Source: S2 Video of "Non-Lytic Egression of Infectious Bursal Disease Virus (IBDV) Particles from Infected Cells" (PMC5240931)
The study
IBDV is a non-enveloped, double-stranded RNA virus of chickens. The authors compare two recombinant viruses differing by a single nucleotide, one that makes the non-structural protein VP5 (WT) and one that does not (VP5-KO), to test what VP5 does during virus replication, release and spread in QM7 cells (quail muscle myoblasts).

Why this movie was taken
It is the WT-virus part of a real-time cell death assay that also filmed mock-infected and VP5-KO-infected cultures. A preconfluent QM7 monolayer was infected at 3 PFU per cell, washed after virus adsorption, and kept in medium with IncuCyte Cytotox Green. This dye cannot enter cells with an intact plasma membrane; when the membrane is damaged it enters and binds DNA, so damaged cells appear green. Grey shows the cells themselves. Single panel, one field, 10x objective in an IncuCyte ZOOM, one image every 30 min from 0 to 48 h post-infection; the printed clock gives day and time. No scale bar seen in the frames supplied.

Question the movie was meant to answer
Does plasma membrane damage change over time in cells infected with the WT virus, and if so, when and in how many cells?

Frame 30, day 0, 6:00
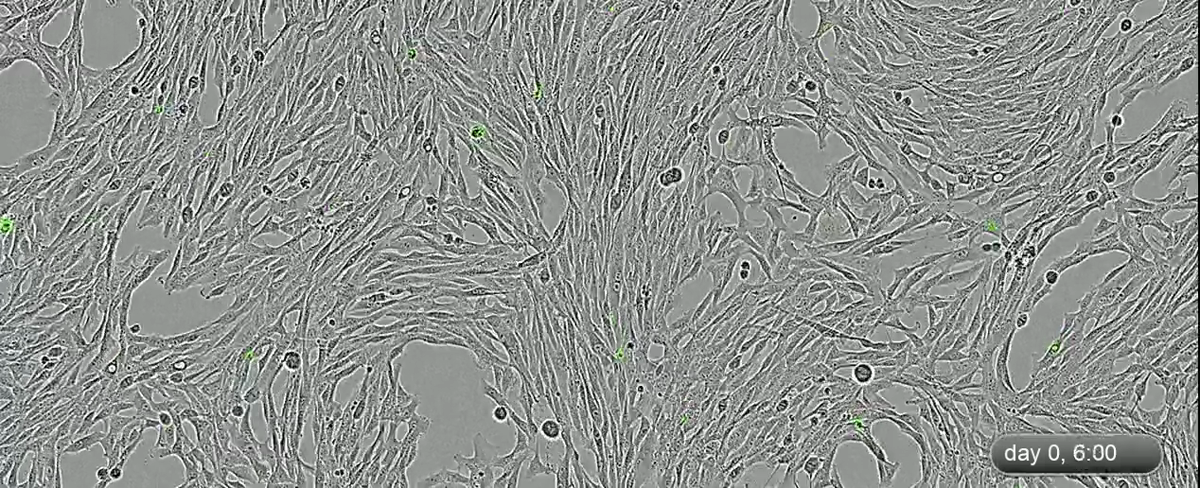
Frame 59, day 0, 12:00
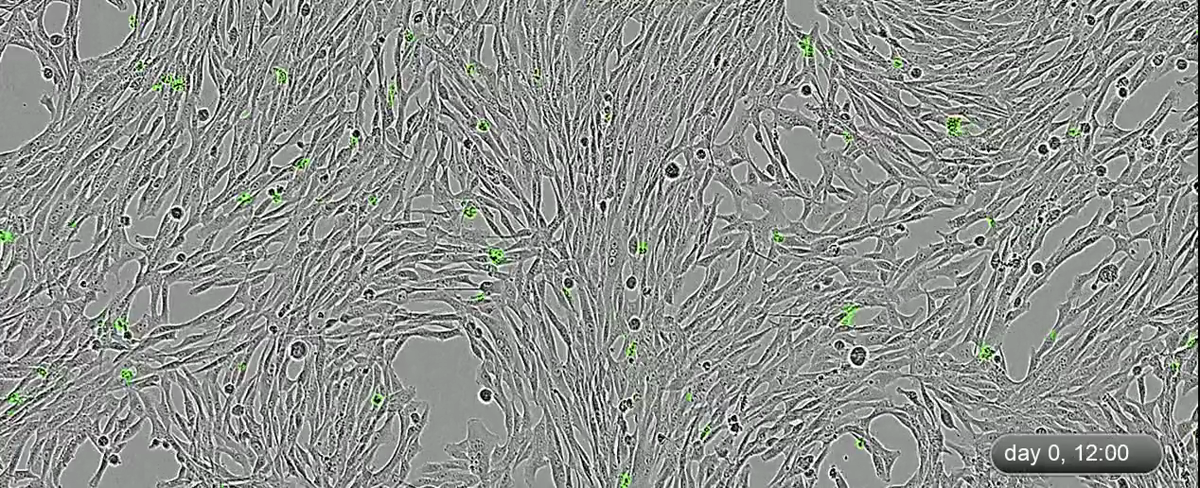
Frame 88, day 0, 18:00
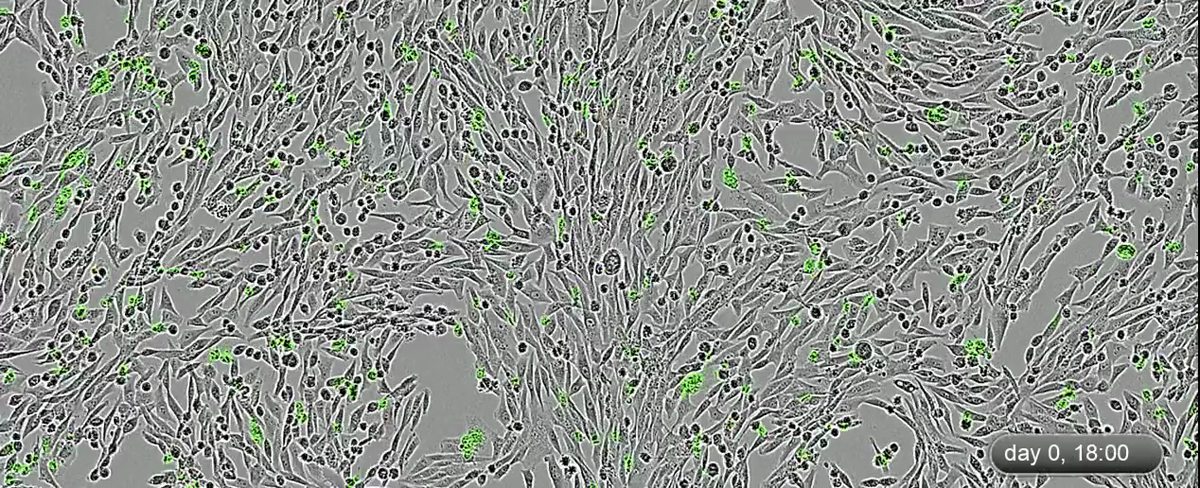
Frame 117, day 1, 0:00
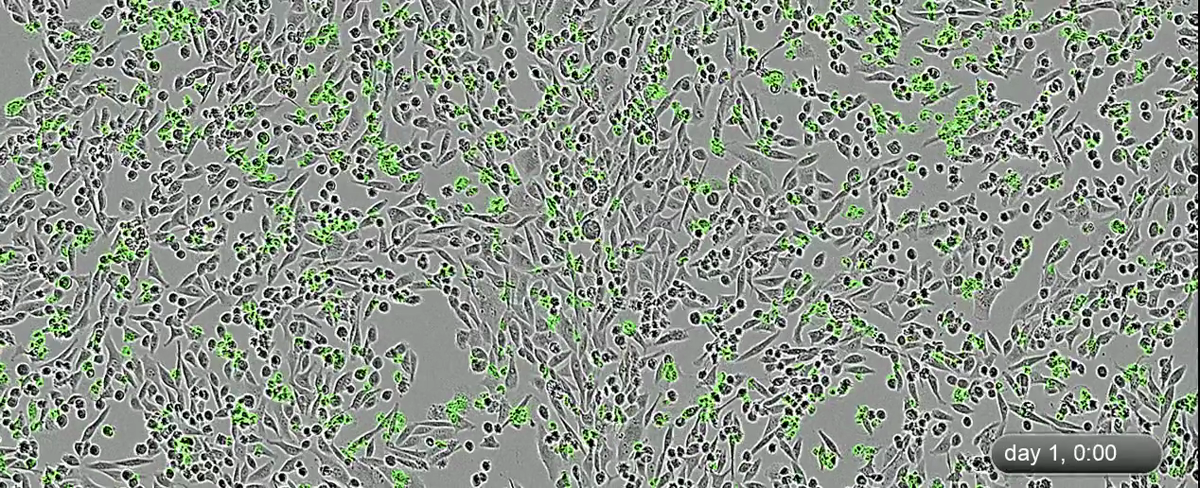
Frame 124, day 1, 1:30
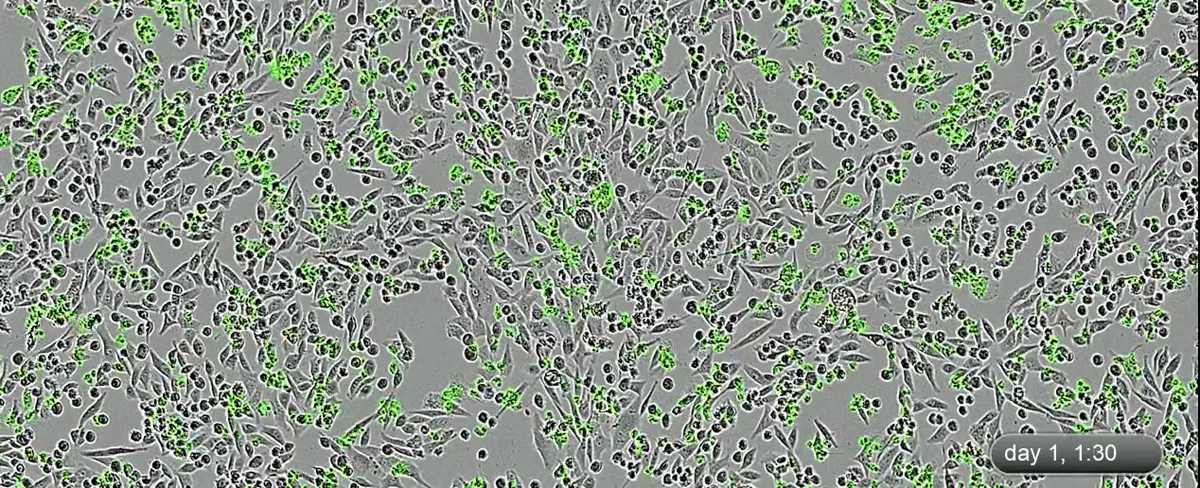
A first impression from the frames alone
The cell that rounds, re-spreads, balloons and leaks after about 20 h may be a multinucleate (fused or polyploid) cell. Seen: from about 2:30 to 16:00 on day 0, one elongated cell shows two or three ring-like profiles with dark centres stacked along its axis, which look like nuclei with nucleoli. At 17:30 the large granular round cell appears at almost the same place among the same neighbours. By position this is the cell that re-spreads at 28-29.5 h, contracts, balloons with internal rings and leaks by 38.5 h as one unfragmented body. Established: QM7 are myoblasts, so fused or multinucleate cells are possible. Inference: a large multinucleate cell would dilute viral or death signals and have more membrane and cytoplasm in reserve, which could explain the long sealed phase and the single balloon-like ending. Some of the 'vacuoles' may then be nuclei. If so, this death type reflects cell state rather than a separate viral pathway.

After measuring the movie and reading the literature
The round-and-respread cell may be a failed mitosis
A large cell that rounds up, flattens again and only much later leaks in a virus-infected culture may be an unusually large, many-nucleoled or multinucleate cell that tried and failed to divide, because three uninfected cells each show parts of the same sequence, though none shows all of it.

What cannot be tested comes first: there is no DNA label, so neither mitosis nor nuclear number is proved, and an automatic count of multi-ring cells failed.

The first reader described the cell correctly. In the 97 distinct images, one wide cell carries two to three ring-like profiles with dark centres from 1 to 16 h. They disappear at 16.5 h within the same outline, which contracts at 17 h into the large granular round cell. Steps of 0.8-3.1 px tie it to the cell at 25.5 h. At 26 h it breaks into lobes and closes into a smaller body; this is the weakest identity link, with steps of 8.8 and 5.6 px. It re-spreads at 29 h, contracts at 33.5 h, balloons and turns green at 38.5 h.

Loss of nuclear detail followed by rounding is how cells enter mitosis. I followed 8 interpretable large round cells: 4 WT, 3 mock, 1 VP5-KO. Multiple profiles were lost at or just before rounding in 6 of 6 whose earlier state was visible. A lobed stage followed in 5 of 8, and re-spreading in 5 of 8. The full sequence was seen in 3 of 8: the target, a WT cell at 2-8 h and the VP5-KO cell, where re-spreading had only begun. No mock cell showed all of it. Mock A gave the clearest division figure, a plate becoming two bars and two lobes, but ended as fragments; mock C became lobed and stayed compact; mock D rounded and re-spread.

So each part occurs without virus, and the whole sequence occurs once in WT when only about 0.1% of the field is green. A long, failed mitosis of a polyploid or multinucleate cell is the likeliest reading, at about 65%. Against it, the target stayed round for about 9 h, not 2-3 h, shows no clear plate, and rounded when many WT cells were rounding; a virus-driven round phase remains possible.

The rings may be nuclei or several nucleoli in one large nucleus. The idea that size dilutes death signals is not supported: one similar WT cell rounds at 16 h and leaks by about 20.5 h. The final balloon and leak may be virus-induced.

The source paper plots population death only and mentions 'one or two' nuclei. Failed division of multinucleate cells is known; only the QM7/IBDV setting is left as new. The examples were found backwards from round cells, so no rates are given.

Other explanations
(a) Virus-driven death phase (rounding as cytopathic effect, lobing as apoptotic blebbing, re-spreading as recovery). For: 16.5-17 h coincides with mass rounding in WT; no mock cell shows the full sequence; the two mock cells that became lobed did not re-spread. Against: full sequence in WT 551,422 at 2-8 h; rounding and re-spreading in mock D; profile loss with rounding in mock A and C. About 25% for the round/re-spread phase. The final balloon and leak may well be virus-caused; mock D did not visibly leak by 48 h.
(b) Multinucleate or large size delays death by dilution (reader). For: the target's 21 h sealed time. Against: WT 396,186 leaks about 4.5 h after rounding. WT 864,346 (round by 2 h, leak at 26 h) is neutral. About 10%.
(c) Rings are nucleoli of one large nucleus. For: in mock, three dark dots in one shared halo at 12 h; ring spacing would be about 10 micrometres at IncuCyte 10x (scale inferred, none printed), smaller than DAPI nuclei in Fig 5B. About 50%; compatible with the best explanation.
(d) Vacuoles or lipid drops. Against: stable rows for about 15 h, lost together at rounding, same in mock. About 5%.
(e) Identity swap at 26 h. For: steps of 8.8 and 5.6 px and a smaller body afterwards. Against: no other body that size nearby; similar lobing and shrinkage in WT 551,422. About 10%.
(f) Virus-induced fusion. Against: rings already at 1.0 h and similar cells in mock. About 2%.

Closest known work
Nearest opened: PMC2669054 (passages), time-lapse of myxofibrosarcoma lines in which most multinucleate cells arise by acytokinetic division and are Ki-67 positive. Same: failed cytokinesis in a multinucleating line. Differs: human tumour cells, no virus, no dye entry.
PMC6721694 (opened, passages): polyploid cells from slippage, cytokinesis failure or fusion go on to bipolar or multipolar division; heat-stressed human cancer cells.
Not opened, abstract only: PMC4562906, prolonged arrest and slippage give multinucleate cells in Ras senescence; PMC13471472, IBDV causes GSDME-dependent pyroptosis in DF-1 cells, possibly relevant to the balloon-like ending.
Searches on IBDV and mitosis, QM7 polyploidy, virus and mitotic arrest, and IBDV single-cell death gave no title or abstract describing this in QM7 or IBDV-infected cells.
Left as new: only the setting, i.e. such cells in QM7 cultures with and without IBDV, with sealed membrane followed by dye entry in the same cell.

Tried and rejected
Ring-template count of multi-ring cells at matched times: thousands of hits per frame, unselective, so no frequency is claimed; it was also too noisy to track the target's rings.
Large-round tracks (radius 9 px or more, 1 h or longer): 6 mock, 9 WT, 10 KO. The mock tracks correspond to cells A, C and (apparently) D, plus one uninspected at 21 h. Of 9 WT tracks, 4 are the cells counted and 5 were clumps or uninterpretable. Of 10 KO tracks, 1 is cell B; 6 viewed were clumps or uninterpretable, one of them a giant flat cell that contracts at 42 h without a smooth round stage; one at 124,206 is a granular body without the sequence; 2 were not inspected separately. Most WT and KO detections therefore neither support nor test the claim.
Multi-ring cells not seen to round: mock 434,105 and WT 590,25. The dividing cell beside the former at 20 h is a neighbour, since the rings persist.
Identity of mock D with the granular dark cell at 33-48 h is by position and appearance. Repeated frames are movie padding.

